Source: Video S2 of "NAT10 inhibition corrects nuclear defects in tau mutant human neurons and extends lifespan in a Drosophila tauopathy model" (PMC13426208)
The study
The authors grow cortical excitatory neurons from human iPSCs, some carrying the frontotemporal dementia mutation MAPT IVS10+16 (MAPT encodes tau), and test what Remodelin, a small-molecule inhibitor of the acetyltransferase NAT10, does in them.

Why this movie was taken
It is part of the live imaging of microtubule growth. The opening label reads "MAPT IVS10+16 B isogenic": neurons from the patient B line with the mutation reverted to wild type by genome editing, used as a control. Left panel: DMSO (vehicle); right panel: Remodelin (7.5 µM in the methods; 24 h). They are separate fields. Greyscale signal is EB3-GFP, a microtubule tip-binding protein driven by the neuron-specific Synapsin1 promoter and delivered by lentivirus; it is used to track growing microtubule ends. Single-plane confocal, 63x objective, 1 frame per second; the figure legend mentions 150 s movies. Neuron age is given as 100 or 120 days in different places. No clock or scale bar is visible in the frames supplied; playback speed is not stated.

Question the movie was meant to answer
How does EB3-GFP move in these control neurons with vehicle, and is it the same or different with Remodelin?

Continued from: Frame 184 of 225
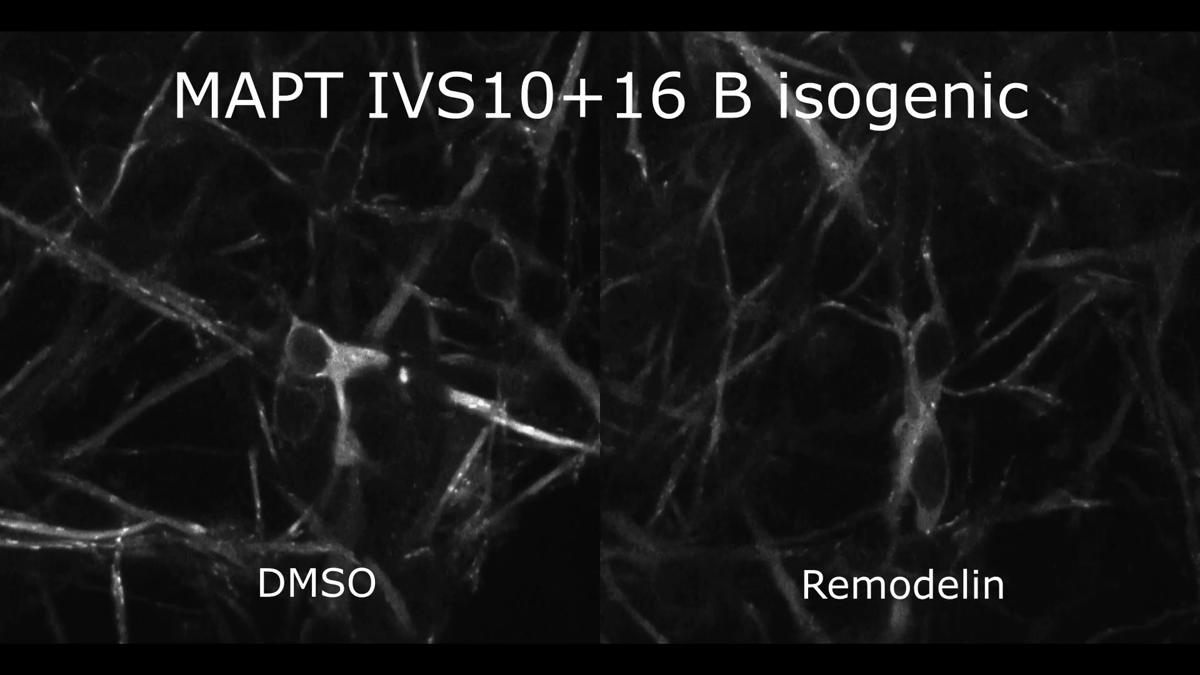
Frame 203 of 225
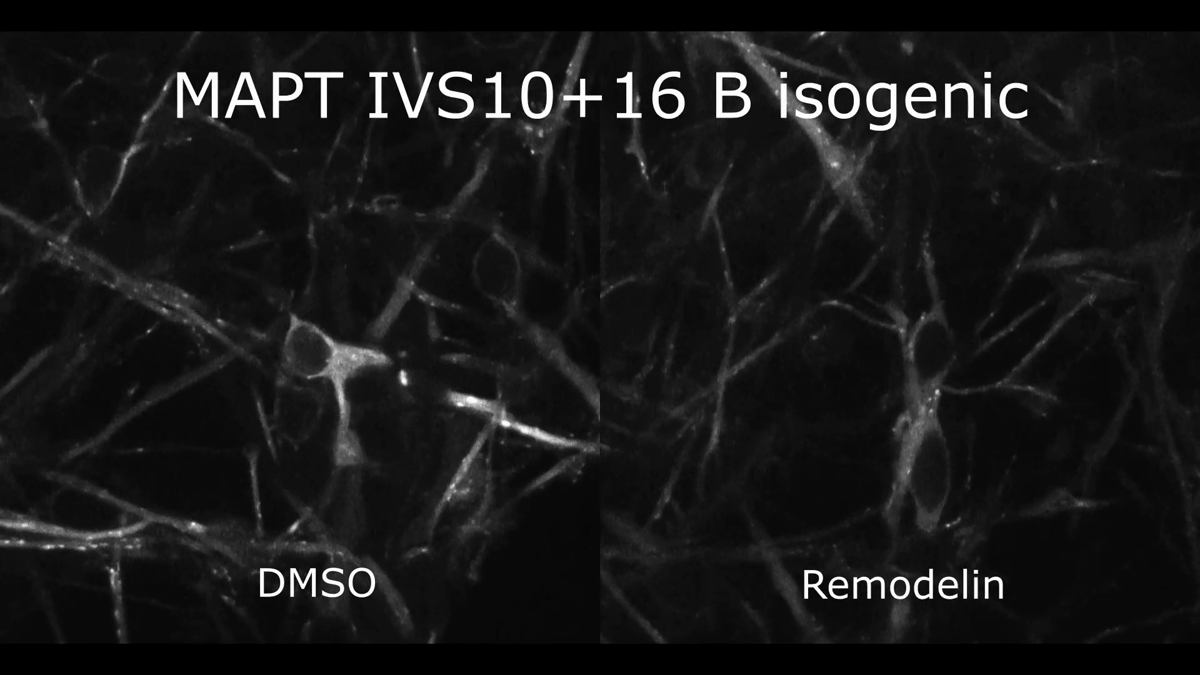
The microtubule beneath the central DMSO nucleus completes a long run. Its EB3 tip advances another quarter of a nuclear width along the lower rim and then dims, leaving a thin line behind it. From its first appearance at the junction it has grown for nearly 50 s and most of a nuclear width. The comet above the nucleus also fades toward the corner of the soma. Both probably stop or leave the focal plane, but neither was seen to enter the nucleus.

In the cell below the neurite crossing, comets keep moving down the neurite while puncta over the soma remain, only slightly dimmer.

In the Remodelin neurons, the newest comet travels outward in the side branch. The bright focus in the upper thick process has been present since the start, creeping only slowly, so it is not a comet. It could be a centrosome-like site or a knot of overlapping microtubules, since comets run outward in branches nearby.

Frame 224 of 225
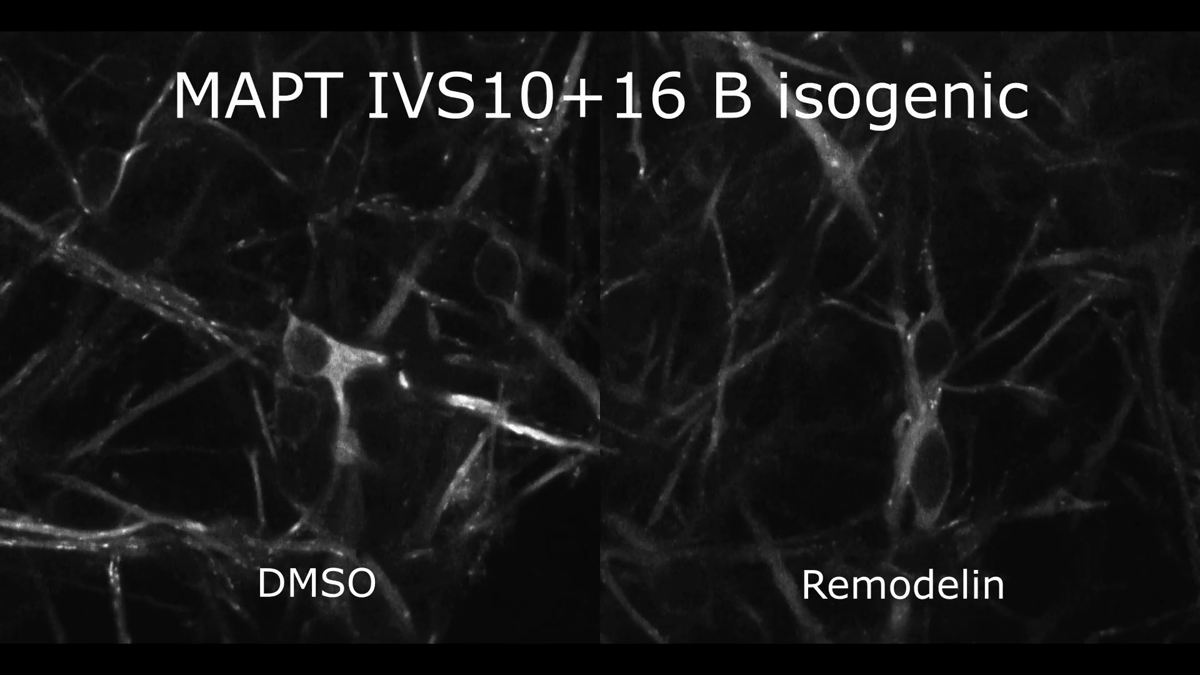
Plus-end growth continues to the end of the movie as brief, directed runs. The thin line beneath the central DMSO nucleus disappears early, as expected once the microtubule tip loses EB3 by stopping or leaves the focal plane. A new focus brightens where the neighbouring rounded soma meets its process and begins to move along the side climbed by an earlier comet. Another marks the tip of the central neuron's broad process at the end. The neurite beside the cell below the crossing still carries puncta, and the bundle still carries separate rows. The central soma and its thin process shift slightly, probably by small movement or focus drift.

In the Remodelin neurons, a comet moves outward in the side branch and others climb beside the upper nucleus toward the fork above it. Directed growth therefore persists with NAT10 inhibited. Comets look slightly slower in this field, but with one field per condition and no scale bar that cannot be credited to the drug.

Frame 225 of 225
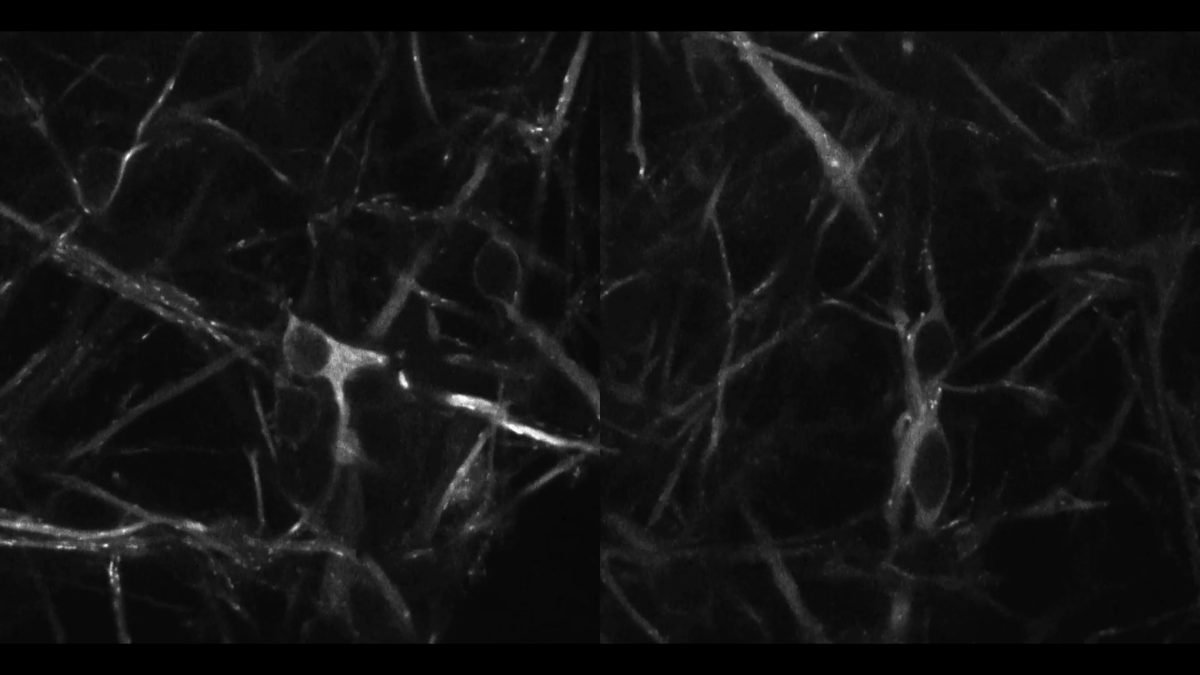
No new moment of biology is shown here: this last frame repeats the previous image, apart from the removed labels. Its unchanged EB3 foci say nothing about whether microtubules are still growing.

The closing view holds punctate EB3 in both cultures. In the Remodelin neurons, foci remain at the fork beside the upper central soma, in the thick process above and in a small cluster between the two somata. The focus in the thick process has been there throughout, whereas puncta between the somata were replaced by successive moving comets. In other neurons comets advance at about 0.08 µm per second (PMC12876149) to 0.2 µm per second (PMC11699562), so real movement needs several seconds to show. The movie ends with travelling plus ends having been present in both conditions, so NAT10 inhibition has not stopped microtubule growth in these corrected neurons. It does not exclude a modest effect on comet speed, lifetime or number.

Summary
Neurons renew microtubules by adding tubulin, mainly at plus ends. EB3 marks an end while it grows and leaves when growth stops, so EB3-GFP reports growth rather than the whole array. The 225 frames hold 150 distinct images, matching 1 per second for 150 s.

Both cultures kept their somata and main neurites nearly in place while EB3 comets travelled along them. In the central DMSO neuron, two comets left the soma through a thin process by about 37 s, and another used the same path from about 68 s. Three EB3 fronts ran in turn down its descending process. From about 87 s, comets crossed the junction of its main processes; one grew beneath the nucleus for nearly 50 s and others passed above it. In the Remodelin neurons, at least three comets ran outward along one side branch, one visible for over a minute, and others climbed between the central somata. Most comets along a given strand shared a direction.

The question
EB3 comets move as directed runs in both conditions, so Remodelin did not abolish microtubule growth in these corrected neurons. Tracking gave about 900 moving segments in the DMSO field and 700 in the Remodelin field. Their median speeds were such that a comet would cover one central DMSO nuclear width in about 70 s with vehicle and 85 s with Remodelin, if both panels share one scale. Segments had similar median durations, about 14–15 s, which underestimates the true runs because tracks break. Growth is therefore similar in kind and about a fifth slower in this Remodelin field. That does not establish a drug effect: each condition has one field, the fields differ in brightness and neurites, and no scale bar is shown. In the study's other paired movies the difference goes either way (slower with Remodelin in the non-disease control and mutant B, faster in mutant A), and DMSO fields alone differ by more than this. Calibrated tracking across many neurons and differentiations is needed.

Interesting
1. Comets in the central DMSO neuron bend above and below the nucleus, and none was tracked across it or across the two central Remodelin nuclei. One comet beside the neighbouring rounded soma did overlap its nuclear edge. In an earlier study, microtubules of FTD-MAPT neurons pushed into and deformed the nucleus (PMC6335264), so smooth skirting would fit the corrected genotype. Confidence: moderate in the paths, low in the link. Volumetric EB3 imaging with a nuclear-envelope marker, beside the mutant line, would test it.

2. A bright focus in the Remodelin field's thick process lasts the whole movie, creeping slowly, while comets run outward in the branches around it. It may be a centrosome-like organising site or overlapping microtubules. Confidence: high in its persistence, low in its identity. Staining for γ-tubulin or pericentrin, and regrowth after nocodazole washout, would decide.

3. The DMSO bundle beside the central soma carries comets both toward and away from that soma, in separate strands, in roughly equal numbers. It probably mixes neurites of different cells, or includes dendrites. Confidence: high in the two directions, low in the cause. Axon and dendrite markers with sparse labelling would separate these.

4. The isolated bright focus beyond the broad process drifts about a quarter of a nuclear width over the movie and loses its faint link to the bright neurite. The neurite could be thinning, retracting or tilting out of plane. Confidence: high in the change, low in the cause. Z-stacks with a membrane marker would tell.

